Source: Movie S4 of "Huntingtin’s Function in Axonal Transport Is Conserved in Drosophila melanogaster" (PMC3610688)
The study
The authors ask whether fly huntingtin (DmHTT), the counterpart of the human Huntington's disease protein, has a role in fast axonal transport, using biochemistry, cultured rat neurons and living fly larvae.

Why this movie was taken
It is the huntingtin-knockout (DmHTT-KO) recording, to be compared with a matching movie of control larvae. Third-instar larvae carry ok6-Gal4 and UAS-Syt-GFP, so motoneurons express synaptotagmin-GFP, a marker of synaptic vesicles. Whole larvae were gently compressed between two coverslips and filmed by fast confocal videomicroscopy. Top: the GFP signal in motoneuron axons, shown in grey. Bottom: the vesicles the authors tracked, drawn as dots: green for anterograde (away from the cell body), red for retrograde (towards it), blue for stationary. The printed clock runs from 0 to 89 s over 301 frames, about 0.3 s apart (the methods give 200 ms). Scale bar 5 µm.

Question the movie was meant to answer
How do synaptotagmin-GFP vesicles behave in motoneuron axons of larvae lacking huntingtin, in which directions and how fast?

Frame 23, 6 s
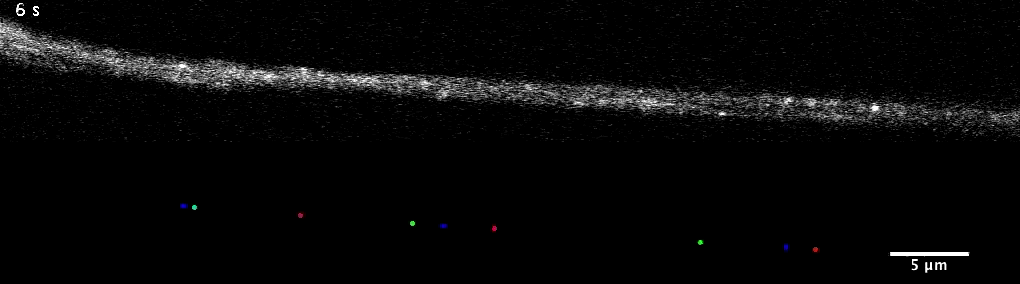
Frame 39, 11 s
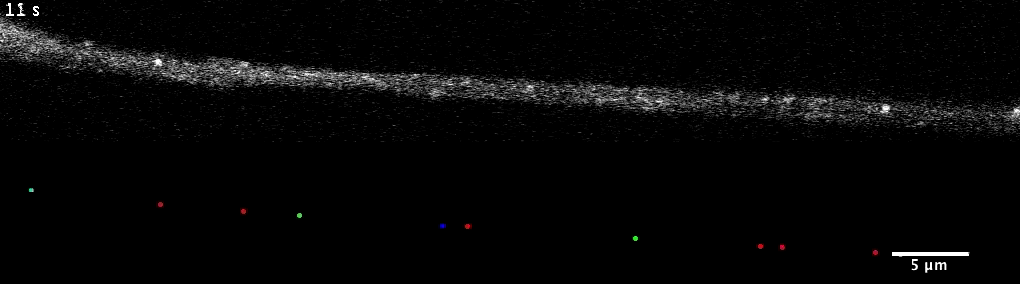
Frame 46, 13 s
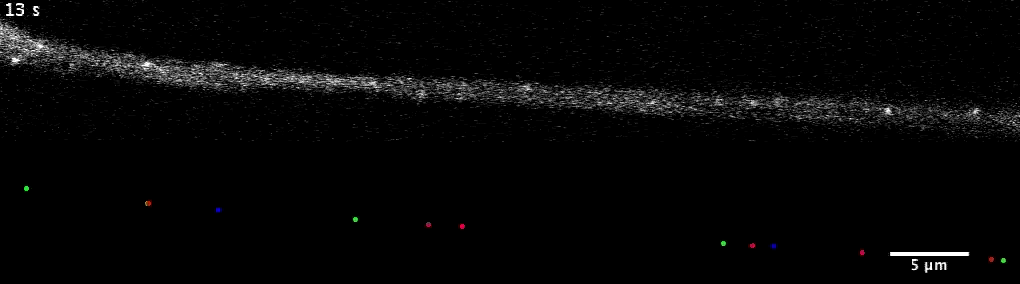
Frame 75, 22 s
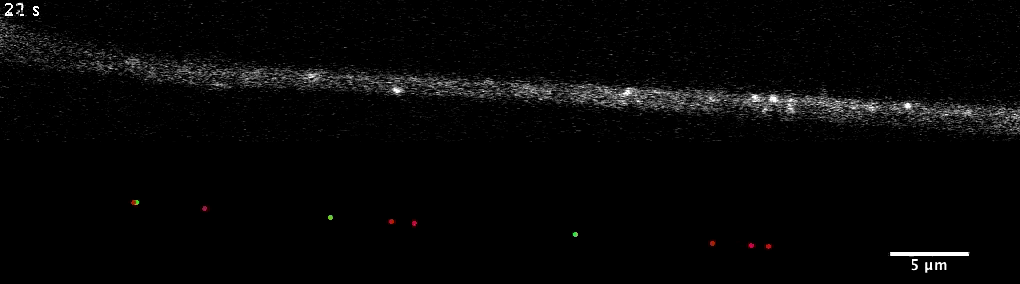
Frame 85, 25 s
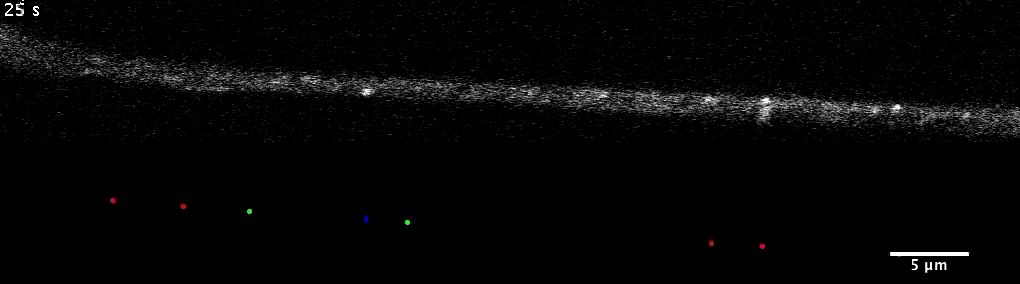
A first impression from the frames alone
One short stretch of axon repeatedly stalls or slows cargo going both ways. Seen: a tracked vesicle is stationary here at 5 s. An anterograde vesicle slows on its approach and crosses slowly at 8-11 s, regaining speed just beyond. Another anterograde punctum stops here at about 21-22 s while its track runs on. A retrograde punctum nearly stops and appears to turn outward here at about 43-44 s. A bright outward patch stalls here at 82-84 s. The notes treat these as separate events and do not point out the shared place. Other vesicles cross the same stretch at 2-3 µm/s, so it is not a full block. Inference: there may be a fixed local feature such as a microtubule end, a parked mitochondrion, a membrane contact or a neighbouring axon touching the bundle, felt only by cargo on one microtubule or in one axon. It could also explain why an inward vesicle turned outward there. Sites were read by eye from sampled frames, and chance clustering has not been excluded.

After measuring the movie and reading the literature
Vesicles linger near one parked bright spot
In one fly nerve without huntingtin, three of eight vesicles crossing the place of a long-lasting bright spot slowed clearly there while others passed, but one short movie cannot show whether the spot is a real obstacle or a coincidence.

The claim that one short stretch of axon holds up cargo needs a clustering test, a second recording and a structural marker. The first was not significant and was weak; the other two do not exist here. What follows concerns one nerve in one movie.

A fixed stalling place would imply a structure there. I straightened the nerve, removed sideways motion and built a full kymograph. It shows something the reader did not report: a nearly immobile Syt-GFP spot at 19.3-20.3 µm, present about 90% of the time. Of eight vesicles that cross it, three slow at least 1.9-fold, two slow mildly and three do not. Of the reader's five events, three stand, one was only a 1.23-fold slowing, and one is cut by a brightness or focus jump at frame 75. The vesicle said to turn outward only hesitated: it drifted out about 1 µm and then resumed its inward journey.

Evidence for a shared place: the events lie within about 0.5 µm of the resident spot, apart from one turning point at 0.86 µm, and 19.25 µm is the slowest shared window of the axon even when any of five tracks is dropped. Had the site been chosen beforehand, p would be 0.003.

Evidence against: it was not chosen beforehand, and the search-corrected p is 0.07-0.08, rising to as much as 0.39 when one track is left out. Strict pauses do not cluster (p=1.0). The authors' tracks show no slowing here (0.93-fold, p=0.93), nor at five resident spots in the control (1.04-fold, p=0.25), though these straight-segment tracks are insensitive. Pauses elsewhere do not sit on resident spots in either movie. All three slow crossers also slowed or paused elsewhere. My test would find a dwell in half the crossers only 24-46% of the time, so the negative is not proof of absence.

The slow crossers are spread over about 0.9 µm across the bundle; with published axon perimeters of 1.1-1.5 µm they may be in different axons, which makes one microtubule end an awkward cause. That is inference; no cause was tested.

The paper's Fig. 6C plots this kymograph, streak included, while the text read discusses only velocities. Pausing at fixed microtubule ends is known in worm axons, and slowing at stationary cargo is reviewed.

Verdict: the resident spot is real and the events are partly real; a local obstacle is unproven. Chance dwelling is somewhat more likely (0.55) than a real pause site (0.35). Nothing ties it to huntingtin.

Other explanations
Shares below divide the 0.35 for a real pause site.
(a) Parked cluster or organelle as a local jam (about 0.2). For: resident streak, slowing in both directions. Against: 3 of 8 crossers pass unslowed, and the bright vesicle dwells about 0.7 µm lateral to the streak.
(b) Microtubule end (about 0.1). For: worm synaptic vesicle precursors pause, and slightly more often reverse, at microtubule ends, and many traverse (PMC7873188). Against: slow crossers lie in lanes up to about 0.9 µm apart, too far for one polymer; mean axon perimeters of 1.1-1.5 µm in comparable larval nerves (PMC5877605) imply about 0.4 µm diameters, so they may be in different axons (inference). No marker filmed.
(c) Something outside the axons, squeezing or touching the bundle (about 0.05). Could act in several lanes; narrowing was not measured.
Other rivals:
(d) Identity swap with the static streak. Plausible for event 3 and for the authors' slow green track in event 4; does not explain event 1's later departure or the bright vesicle.
(e) Tissue motion or refocus. Jumps at frames 75, 100-101, 202-206 and 266-267. Undermines event 3; the last jump falls just before event 5's slow phase, so event 5 is not wholly free of it. Static streaks mostly drift under 0.7 µm.
(f) Loss of huntingtin as cause: untested, one KO and one control axon bundle.

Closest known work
Nearest opened: PMC7873188. Worm synaptic vesicle precursors pause at fixed microtubule ends in both directions while many traverse; places with a stalled resident vesicle were set aside because the stalled cargo may itself cause pausing. Same: repeated pausing at one place, both directions, many passers. Differs: worm, hundreds of passages, sites read from traverse statistics. Left as new: only that a fly motor nerve may have such a place, unproven.
PMC6823667 (opened): review, stationary cargo, mitochondria and actin-rich regions stall passing cargo (citing Sood 2018, Che 2016). Same kind of effect, other systems.
PMC4695265 (Che 2016) and PMC13083050 (Sood 2018): tried, not in the open collection; known only through titles and citing papers.
PMC5877605 (opened): OK6-Gal4 fly motor axons with NPY-GFP, 24% pausing time in controls, more with altered Tau; no shared sites in the passages read.
PMC7331280 (opened): fly htt RNAi lowers Rab4 velocities and raises pause frequency, with blockages; pause positions not mapped in the passages read.

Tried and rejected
Residents as general predictors of pauses (profile from other times): no, KO without the site n=26, p=0.96; control n=16, p=0.75; all KO pauses n=29, p=0.66. The measure scores high at the named site (0.41-0.67) and at 33.5 µm (0.73), so it can detect a case.
All three KO residents pooled: 1.35x over 14 crossings, p=0.005, but without the named site 1.32x, p=0.16; in the authors' tracks without it 0.97x, p=0.97.
Single control residents: 1.01-1.06x, p=0.12-0.72.
Strict-pause clustering: p=1.0. Leave-one-out, registration and power: a check. A check crashed on an index error and gave no clustering result.
Rejected: 'turned outward' for event 4; slowing in event 2.
Limits: my tracks began from waypoints placed by eye, knowing the claim; control pauses were listed by eye; the authors' tracks are straight segments that smooth short slowings; one nerve; 0.3 s sampling; strong bleaching.

